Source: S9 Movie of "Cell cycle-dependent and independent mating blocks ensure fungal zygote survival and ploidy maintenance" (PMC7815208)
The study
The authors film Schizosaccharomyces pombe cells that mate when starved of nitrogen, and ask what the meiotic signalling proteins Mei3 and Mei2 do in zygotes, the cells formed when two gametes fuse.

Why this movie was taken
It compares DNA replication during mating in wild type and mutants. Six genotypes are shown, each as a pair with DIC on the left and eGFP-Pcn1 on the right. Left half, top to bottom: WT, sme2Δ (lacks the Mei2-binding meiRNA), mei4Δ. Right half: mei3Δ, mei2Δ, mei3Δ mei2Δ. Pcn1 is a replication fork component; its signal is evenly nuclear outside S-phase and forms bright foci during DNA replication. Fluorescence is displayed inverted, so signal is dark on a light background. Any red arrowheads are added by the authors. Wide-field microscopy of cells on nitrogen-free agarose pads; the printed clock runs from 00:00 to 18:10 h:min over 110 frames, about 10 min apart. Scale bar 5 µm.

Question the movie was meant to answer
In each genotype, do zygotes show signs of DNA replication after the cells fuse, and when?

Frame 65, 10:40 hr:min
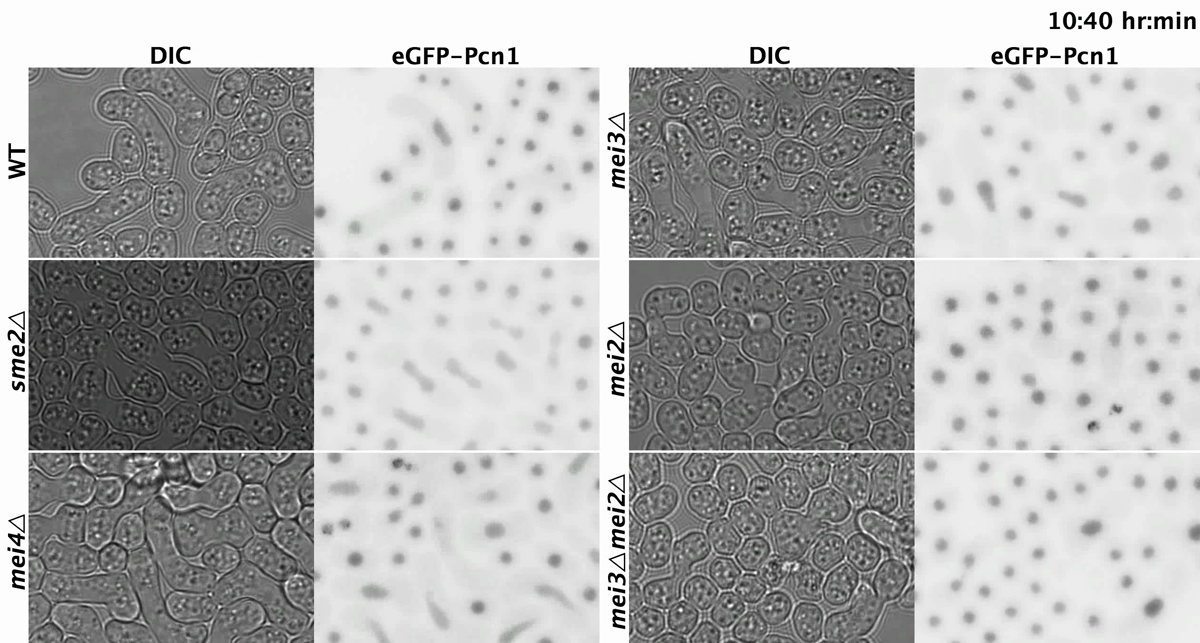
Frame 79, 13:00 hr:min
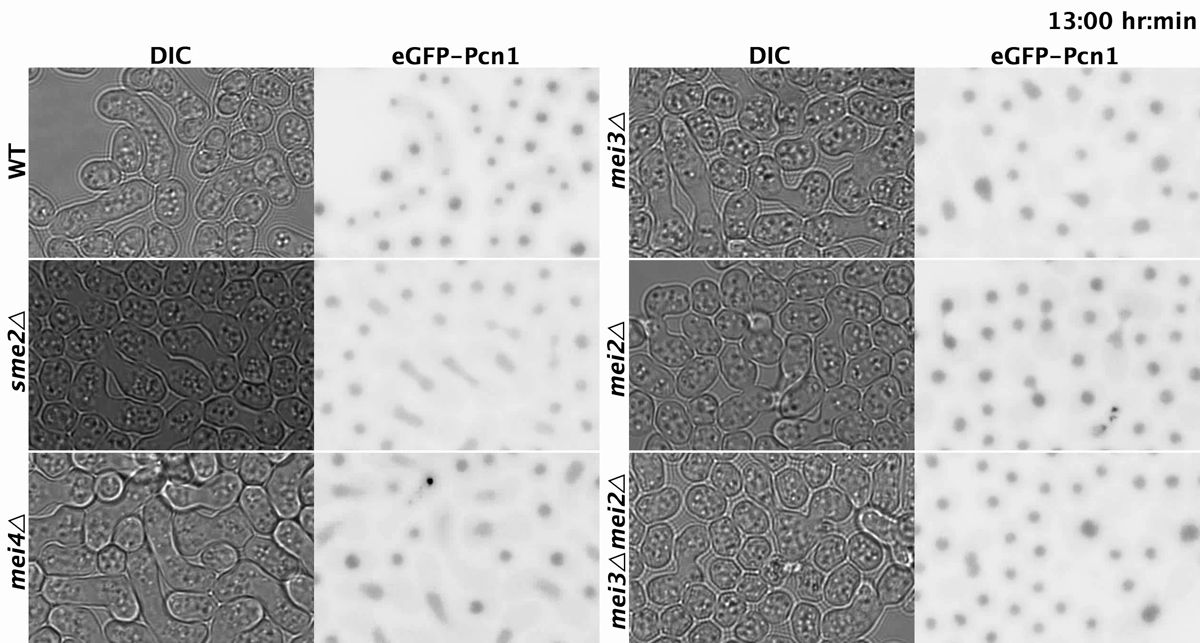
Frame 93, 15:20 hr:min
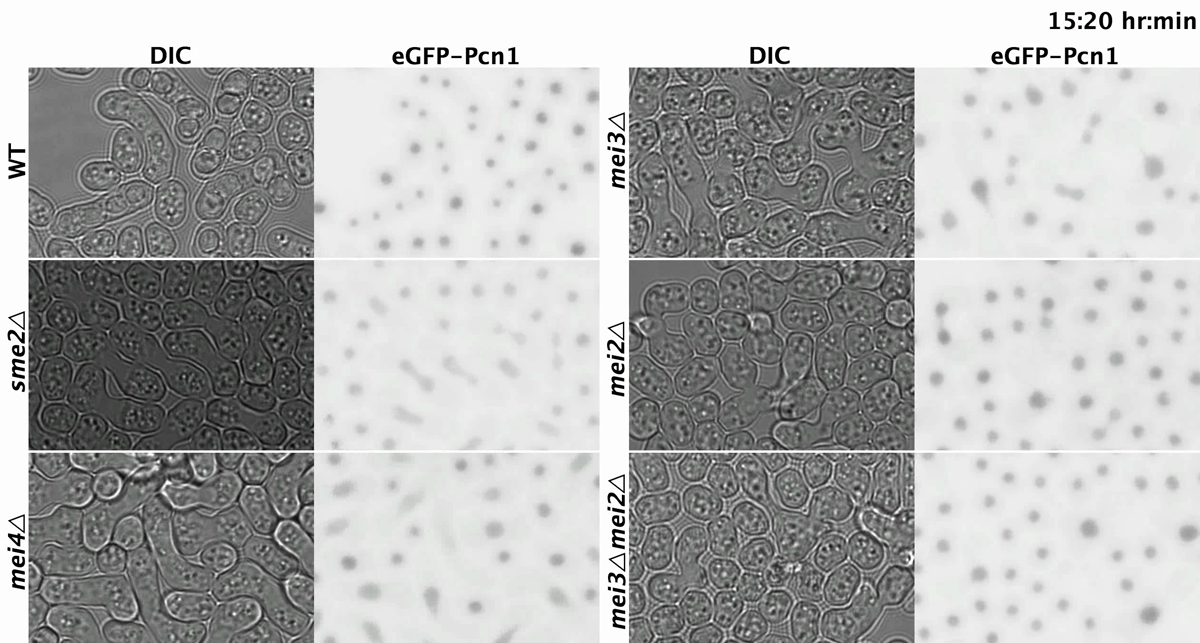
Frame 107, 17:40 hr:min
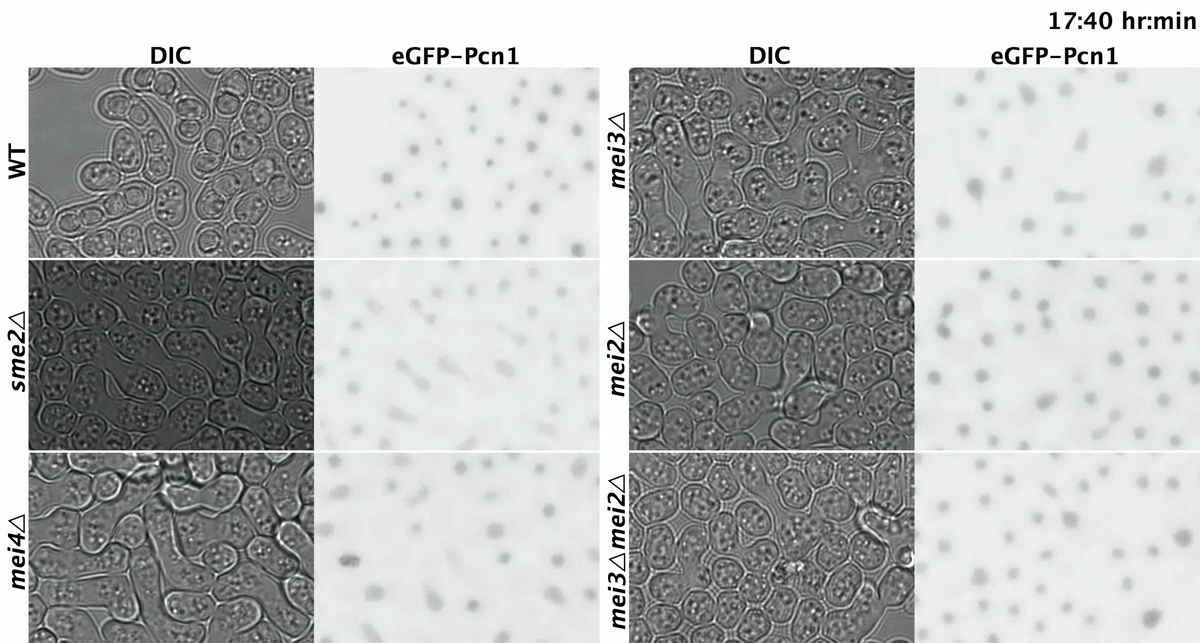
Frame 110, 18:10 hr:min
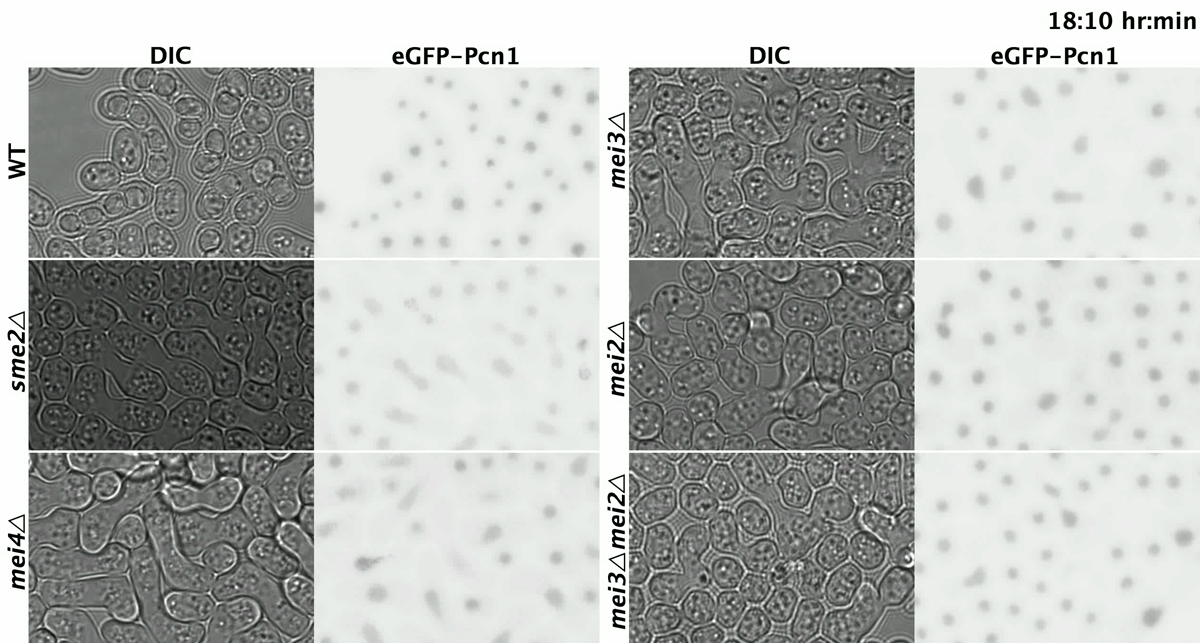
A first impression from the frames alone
A replicated mei2Δ zygote later parts its nuclei and appears to build a wall, as in mitosis. Seen: two bridged masses about 4.5 µm apart for roughly eight hours moved to about 9 µm apart between 12:50 and 13:30. The bridge vanished, each mass became more compact, and a faint wall crosses the neck from about 14:00. No horsetail streak or four-nucleus stage was seen. A neighbour that never showed foci merged its nuclei instead. Inference: a zygote that left G1 without the meiotic programme may return to a mitosis-like division under starvation. Alternatively, karyogamy failed and two haploid nuclei drifted or were pushed apart.

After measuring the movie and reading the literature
Fused yeast cell without Mei2 divides by mitosis
One starved fission yeast zygote lacking Mei2 copies its DNA, waits about eight hours, then parts its nuclear masses and builds a wall, matching the mitosis-like division that the source paper already reports for about a third of such zygotes.

What cannot be tested comes first: this cell carries no spindle, ring or parental-chromosome marker, so mitosis in it is inferred, and the ploidy of its products is unknown.

When two starved fission yeast gametes fuse, the zygote normally replicates its DNA and enters meiosis. In the mei2Δ panel, which lacks the factor that specifies meiosis, two joined pairs show replication foci. One of the two divides. The other replicated late and is still a dumbbell when the film ends 4.8 h later, too early to call, since the divider waited 7.5 h.

The first reader described the divider correctly. Foci appear in both lobes and in the bridge. The lobes then sit 4.2-4.9 µm apart, draw in to 3.8 µm, and part to 6.4, 7.8 and 8.9 µm in three successive frames, with a maximum of 9.1 µm; the bridge vanishes. A faint arc crosses the neck at about 14:00 by eye, and the wall is certain from 15:10. A neighbouring pair with no foci seen by eye merges its nuclei instead.

Abrupt parting after contraction, followed by a wall, fits anaphase and septation better than drift. An unmated cell in the same panel replicates and then divides, which shows what a starved division looks like here. The one replicating zygote outlined in S10 divides too, after its nuclei had visibly merged, and the two zygotes arrowed in S2 form rings at the neck. These are chosen examples, so they give no rate. S1, viewed in seven frames without a nuclear marker, is uninformative. No comparable parting was seen in mei3Δ or mei3Δ mei2Δ at every fourth frame, although one faint pair in the double mutant was lost from view.

Three measurements do not help the mitotic reading: lobe signal ratios do not distinguish one nucleus from two, no rounded nucleus precedes the split, and the daughters drift partly back to 7.7 µm. They leave about 8% for two nuclei that never fully joined.

The mitotic reading is the paper's own. It reports division in one third of mei2Δ zygotes, shows a spindle, ring and septum, ties division to passage through S phase with this reporter and strain, and calls the cycle mitotic. S1 Fig shows that division persists without Pat1 and is essentially lost without Mei3; Fig 3 mentions mitotic division of zygotes. So the finding is real, correctly read and already published. What is left is the two-lobed nucleus before division in one cell. Fission yeast can enter meiosis before karyogamy completes (PMC3673945), but separate inheritance of parental chromosomes here would need marked chromosomes to test.

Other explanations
(1) Karyogamy never completed and two nuclei were pushed or drifted apart, with a wall between: about 8%. For: dumbbell for about 8 h with no rounded stage; signal ratio not discriminating; the nuclei drift partly back. Against: foci in the bridge at f30, abrupt parting after contraction, merged nucleus before division in S10. (2) Meiosis I alone: about 1%; no horsetail or four-nucleus stage seen, and the paper finds mei2Δ zygotes never sporulate. (3) Focus, drift or display artefact: under 1%; neighbours stay put, positions persist 27 frames and a wall is visible.

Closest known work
Nearest: PMC7815208 (opened, the source): same division, same reporter and strain, with spindle and ring shown in other strains; left as new is only the dumbbell shape before division in 1 cell. PMC3673945 (opened, passages): mal3Δ zygotes enter meiosis before karyogamy completes; same in dividing without completed nuclear fusion, different in being meiotic with two nuclei. PMC6170507 (not opened; abstract): says mei2Δ arrests before premeiotic S, which the source revises.

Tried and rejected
Single-threshold peak detection mixed in neighbouring nuclei, replaced by a masked two-centroid track. Lobe signal ratio as a test of nuclear mixing: not discriminating. Wall profile before f92: not separable from granules; f88 and f90 peaks lie at the profile edge. Automatic foci detector on even frames finds the two pairs and the unmated cell but misses some foci frames, so it is not used for timing; it also flags the merging neighbour once (f80, z 4.0), so 'no foci' there means none seen by eye. Three literature searches found nothing nearer.

